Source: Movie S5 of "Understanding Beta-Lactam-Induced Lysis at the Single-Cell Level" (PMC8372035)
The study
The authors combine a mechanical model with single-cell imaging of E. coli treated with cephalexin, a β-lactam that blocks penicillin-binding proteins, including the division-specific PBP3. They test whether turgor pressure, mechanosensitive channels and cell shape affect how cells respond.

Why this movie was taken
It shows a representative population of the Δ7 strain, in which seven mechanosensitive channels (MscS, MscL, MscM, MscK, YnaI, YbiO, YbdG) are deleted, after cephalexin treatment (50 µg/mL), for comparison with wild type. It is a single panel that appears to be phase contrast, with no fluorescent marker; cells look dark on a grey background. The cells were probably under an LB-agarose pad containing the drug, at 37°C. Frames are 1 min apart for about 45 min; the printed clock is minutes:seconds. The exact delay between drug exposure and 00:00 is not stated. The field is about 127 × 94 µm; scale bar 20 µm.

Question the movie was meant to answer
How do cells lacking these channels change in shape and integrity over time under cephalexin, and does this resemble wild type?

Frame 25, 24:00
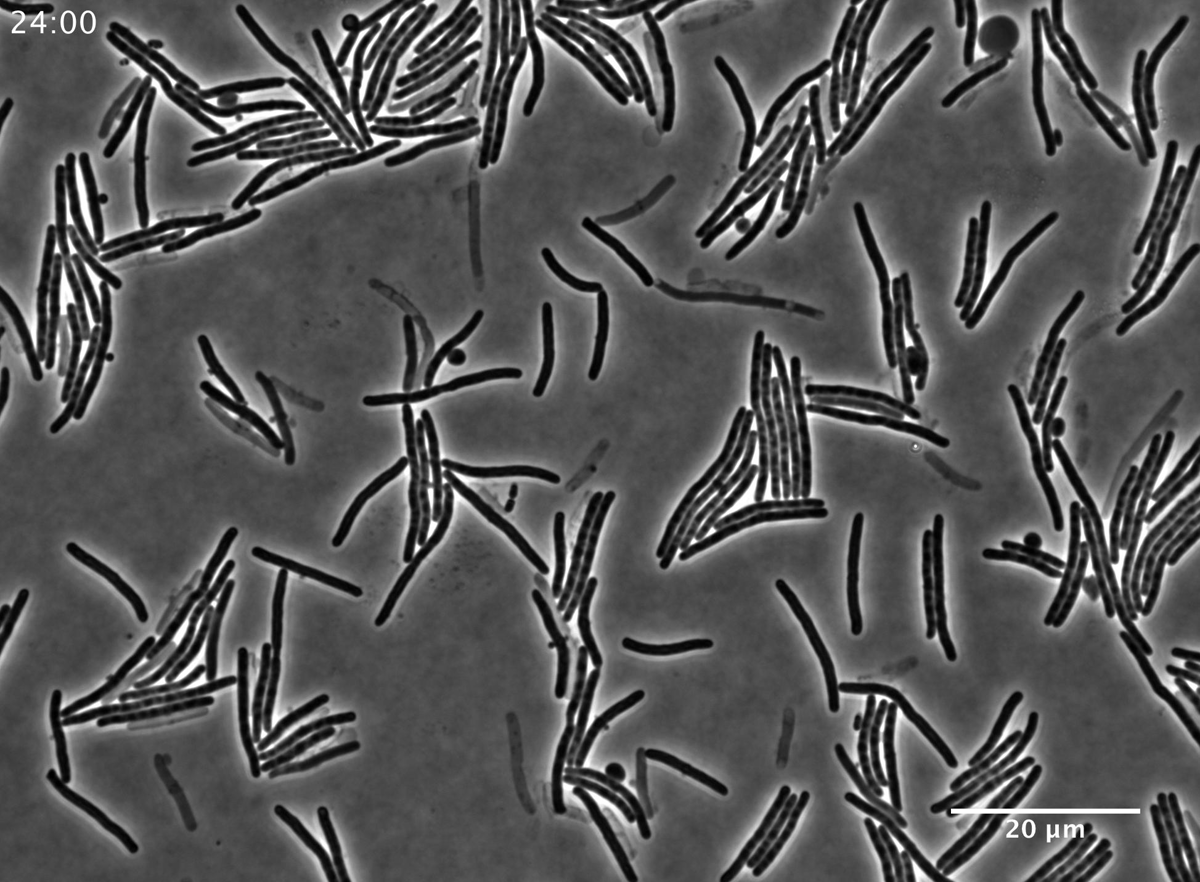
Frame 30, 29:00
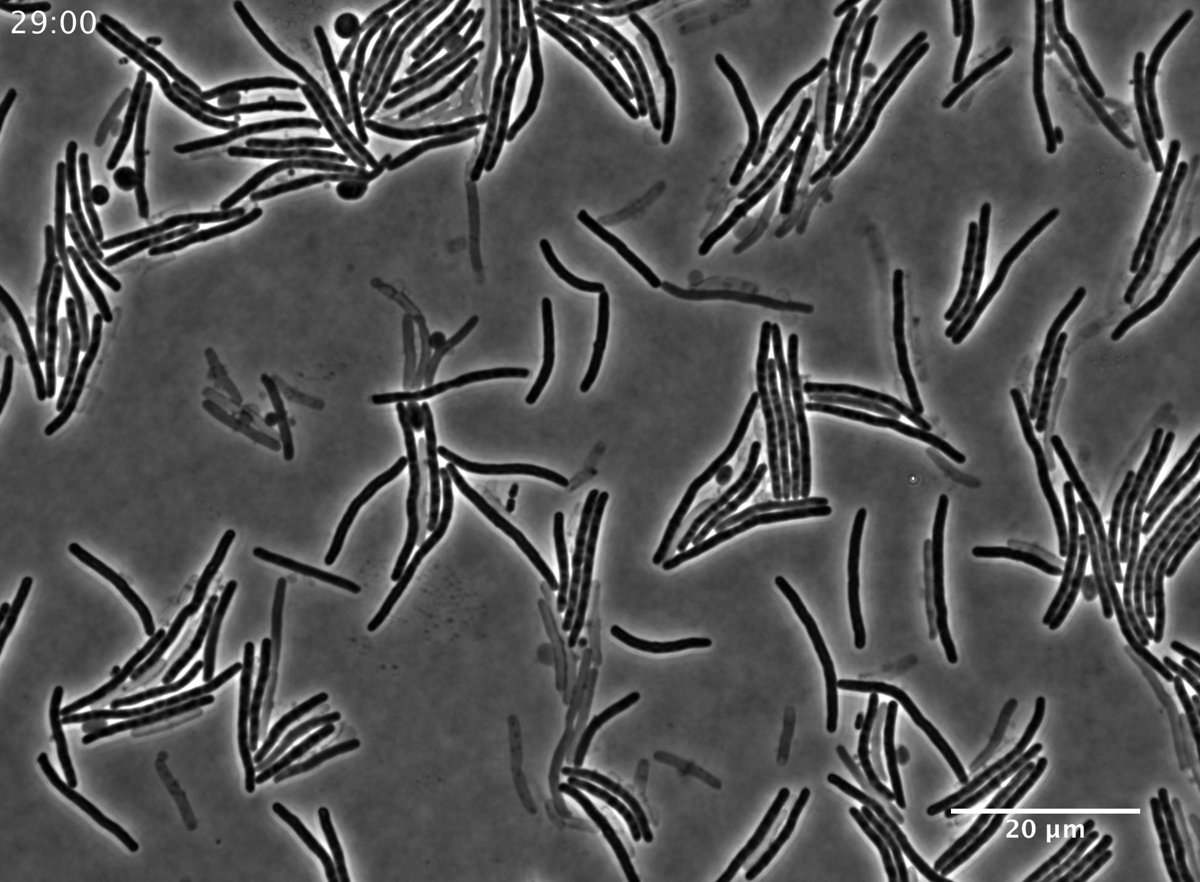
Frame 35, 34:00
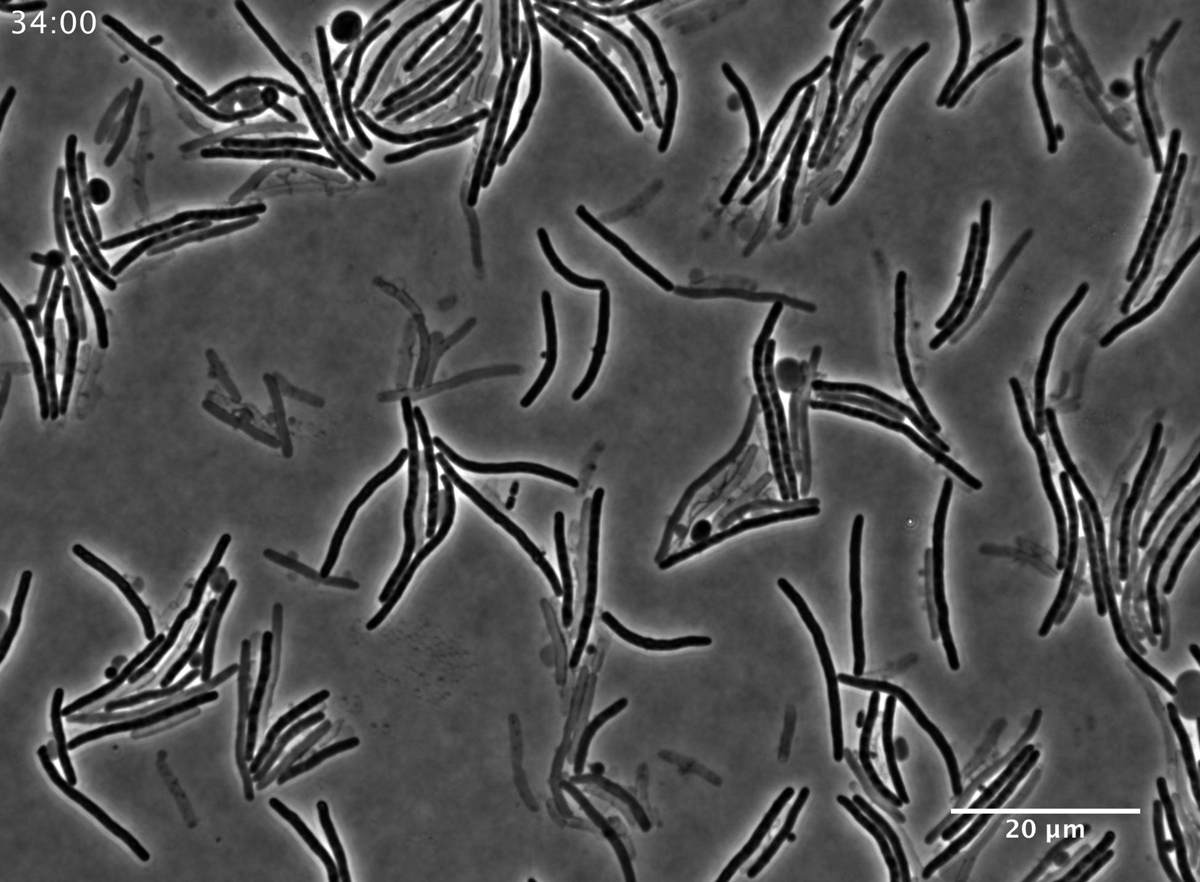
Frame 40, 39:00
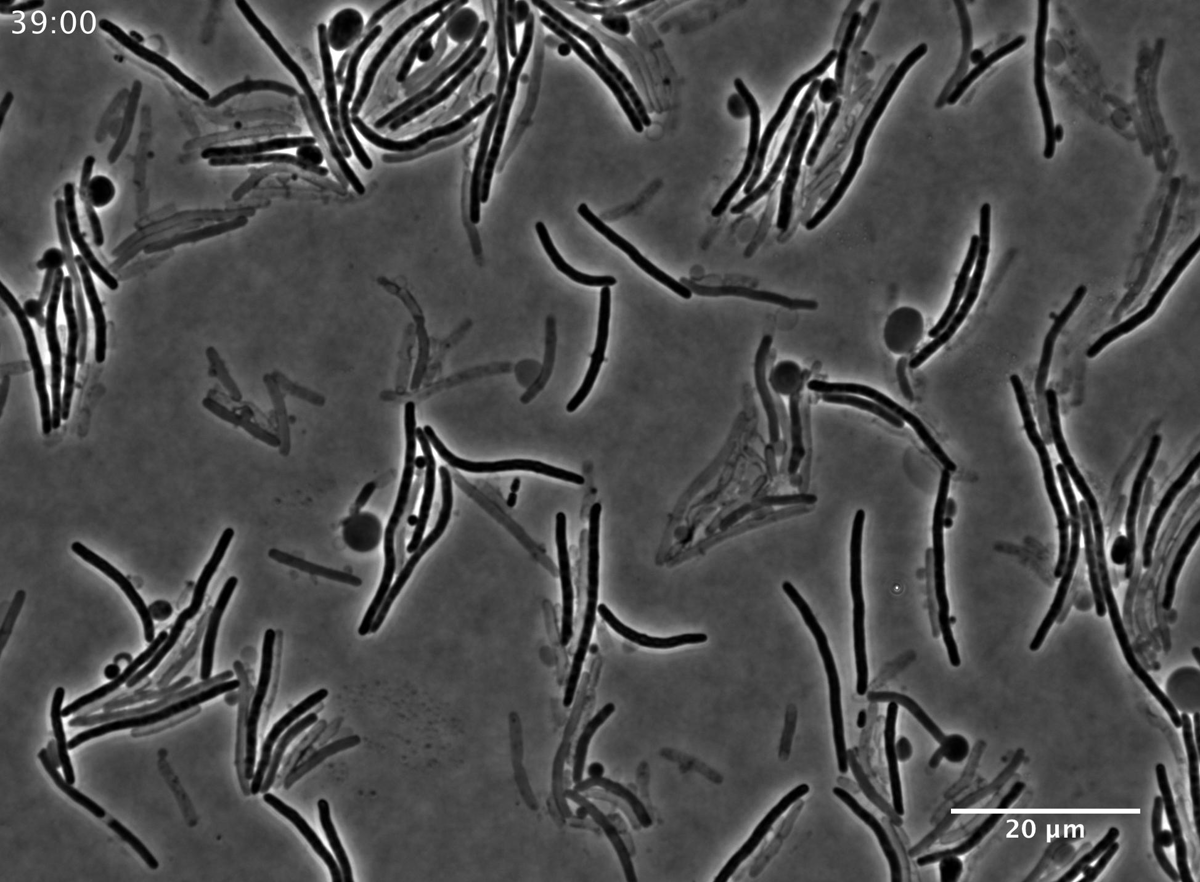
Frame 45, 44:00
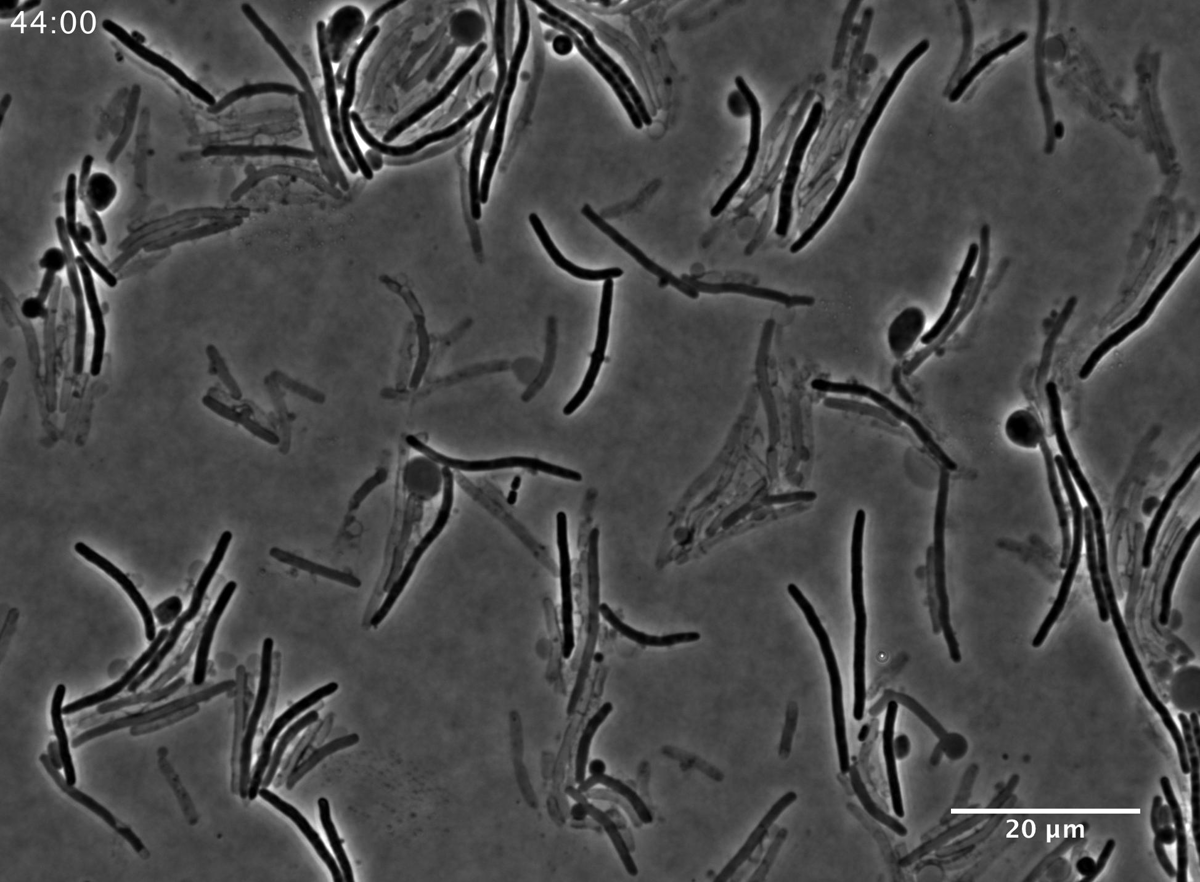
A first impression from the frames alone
The largest sacs share a ceiling of about 4–5 µm, which may be set by the rod's membrane area. The biggest sacs in different clusters repeatedly reach about 4–5 µm and then plateau, pale or burst; none becomes clearly larger. By simple geometry, a sphere 4–4.6 µm across has about 50–66 µm² of surface, close to the side area of a rod 1 µm wide and 16–21 µm long. Its volume of 33–51 µm³ is two or more times that of such a rod. A truly spherical sac would therefore need nearly all the rod's inner membrane plus substantial water entry. Membrane supply, rather than wall-gap size alone, may limit final size, so longer filaments should make larger sacs. Flattening under the agarose would weaken the volume argument.

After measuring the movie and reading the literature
No shared size limit for bursting membrane sacs
The largest sacs that antibiotic-treated E. coli push out before bursting are often about as big as the parent rod's surface could cover, but they share no 4–5 µm limit, and sac size did not track rod length within either strain tested.

Cephalexin weakens the wall of E. coli, and the membrane escapes as a round sac that soon bursts. The first reader saw the largest sacs stop at about 4–5 µm in Δ7 and proposed that the rod runs out of membrane.

What counts against this comes first. The paper's supplement plots 158 Δ7 sacs: radii fall off smoothly to about 2.8 µm, with an isolated bin beyond 3 µm. There is no ceiling at 4–5 µm diameter. In the ΔaqpZ movie one sac measures 5.43 µm with a near-perfect circle fit, and others are larger with poorer fits.

The large sacs themselves are real. Seven inside the field measure 3.4–4.6 µm; two plateau for 8–12 minutes and four pale or vanish within a minute or two. The 5 µm examples at the right edge are cut off and cannot be measured.

I then tested membrane supply in ten cells whose parent rod could be traced, three of them uncertainly. A sphere of the sac's width would need 0.70–1.89 times the rod's side area. Allowing 10% stretch, only 4 of 10 fit at the measured rod width; 7 of 10 fit if the rods are 1.0 µm wide, as the paper states. The answer therefore depends on a width that phase contrast gives poorly.

The predicted link with length is not established. Spearman is 0.41 (p=0.24) for all ten, −0.7 (p=0.19) within Δ7 and 0.6 (p=0.28) within ΔaqpZ, with five cells each. An earlier apparent slope from eight pooled cells faded when two more were added. One long ΔaqpZ filament burst after a sac of only about 3 µm and left a full-length pale rod. Pale rods also remain behind several large sacs, though these may be wall and outer membrane.

Sac height is unseen. A sphere that kept the rod's volume would be only 2.3–3.3 µm, so these sacs took up water or are flattened; a disc 0.4–1.0 µm high would fit without extra membrane.

The source paper already assumes that membrane area limits bulge expansion and plots the sizes. I found no per-cell comparison with rod length, and mine is inconclusive.

Verdict: big sacs confirmed, shared ceiling wrong, membrane limit untested. The simplest account is the tail of a broad spread of burst sizes. Longer filaments might help explain the larger ΔaqpZ sacs; that is only an inference.

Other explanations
1. Membrane supply is an upper bound on the largest sacs (the reader's idea): about 25%. For: 7 of 10 sphere areas fit within the rod area plus 10% if width is 1.0 µm; rod A is left mostly emptied, C keeps a short dark plug. Against: only 4 of 10 fit at measured width; no within-strain length relation; pale rods persist in D, E, P, R, V and W, although a pale rod may be wall and outer membrane only.

2. Flattened sac holding the rod's volume: not excluded. For the first 8 cells a disc 0.42–1.01 µm high needs 0.65–1.08 of the rod area.

3. A sphere with the rod's unchanged volume: predicts 2.3–3.3 µm for those 8; excluded for these selected sacs. A spherical sac would hold 2.6–9.4 times the rod's volume.

4. Lysis tension sets size (the paper's model): compatible with a broad distribution; not tested here.

5. Strain effect in ΔaqpZ: cannot be separated from filament length.

6. Width control (paper's Eq. 6): not testable in rods of near-uniform width.

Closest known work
PMC8372035 (source paper, opened at passages and figures; the only paper opened). Same: area-limited expansion is a model assumption, and Δ7 and ΔaqpZ radii are plotted. New here: only a small per-cell comparison with rod length and area, which was inconclusive.

Wong and Amir 2019, Biophys J (cited there as the model's origin): searched for, not found in the open library, not opened.

PMC10333910 (abstract opening only): links filamentation to probability of lysis, not to sac size.

PMC7590531 (abstract opening only): Enterococcus protoplasts limited to 6 µm when membrane synthesis is inhibited; slow growth, no bulging.

PMC6463199 (abstract opening only): E. coli giant protoplasts up to 10 µm after culture with inhibitors.

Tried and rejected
Dark-mask opening merged touching rods and ghosts; kept only for isolated sacs. Ring detection without a contrast filter returned background. Edge fits with few rays give inflated values (I, K, L, T, U, parts of S and Q). U: detector 4.1 µm but edge fit 5.4 µm, non-circular, not used. Wild-type detection failed three times. Parents of B, E, K, L, Q, T and U could not be assigned. My earlier statement that D was largely emptied was wrong: a grey rod remains. My earlier support for square-root scaling, from 8 pooled cells, did not survive two more cells. The test that would decide, sac height by membrane dye, cannot be run on phase-contrast movies.

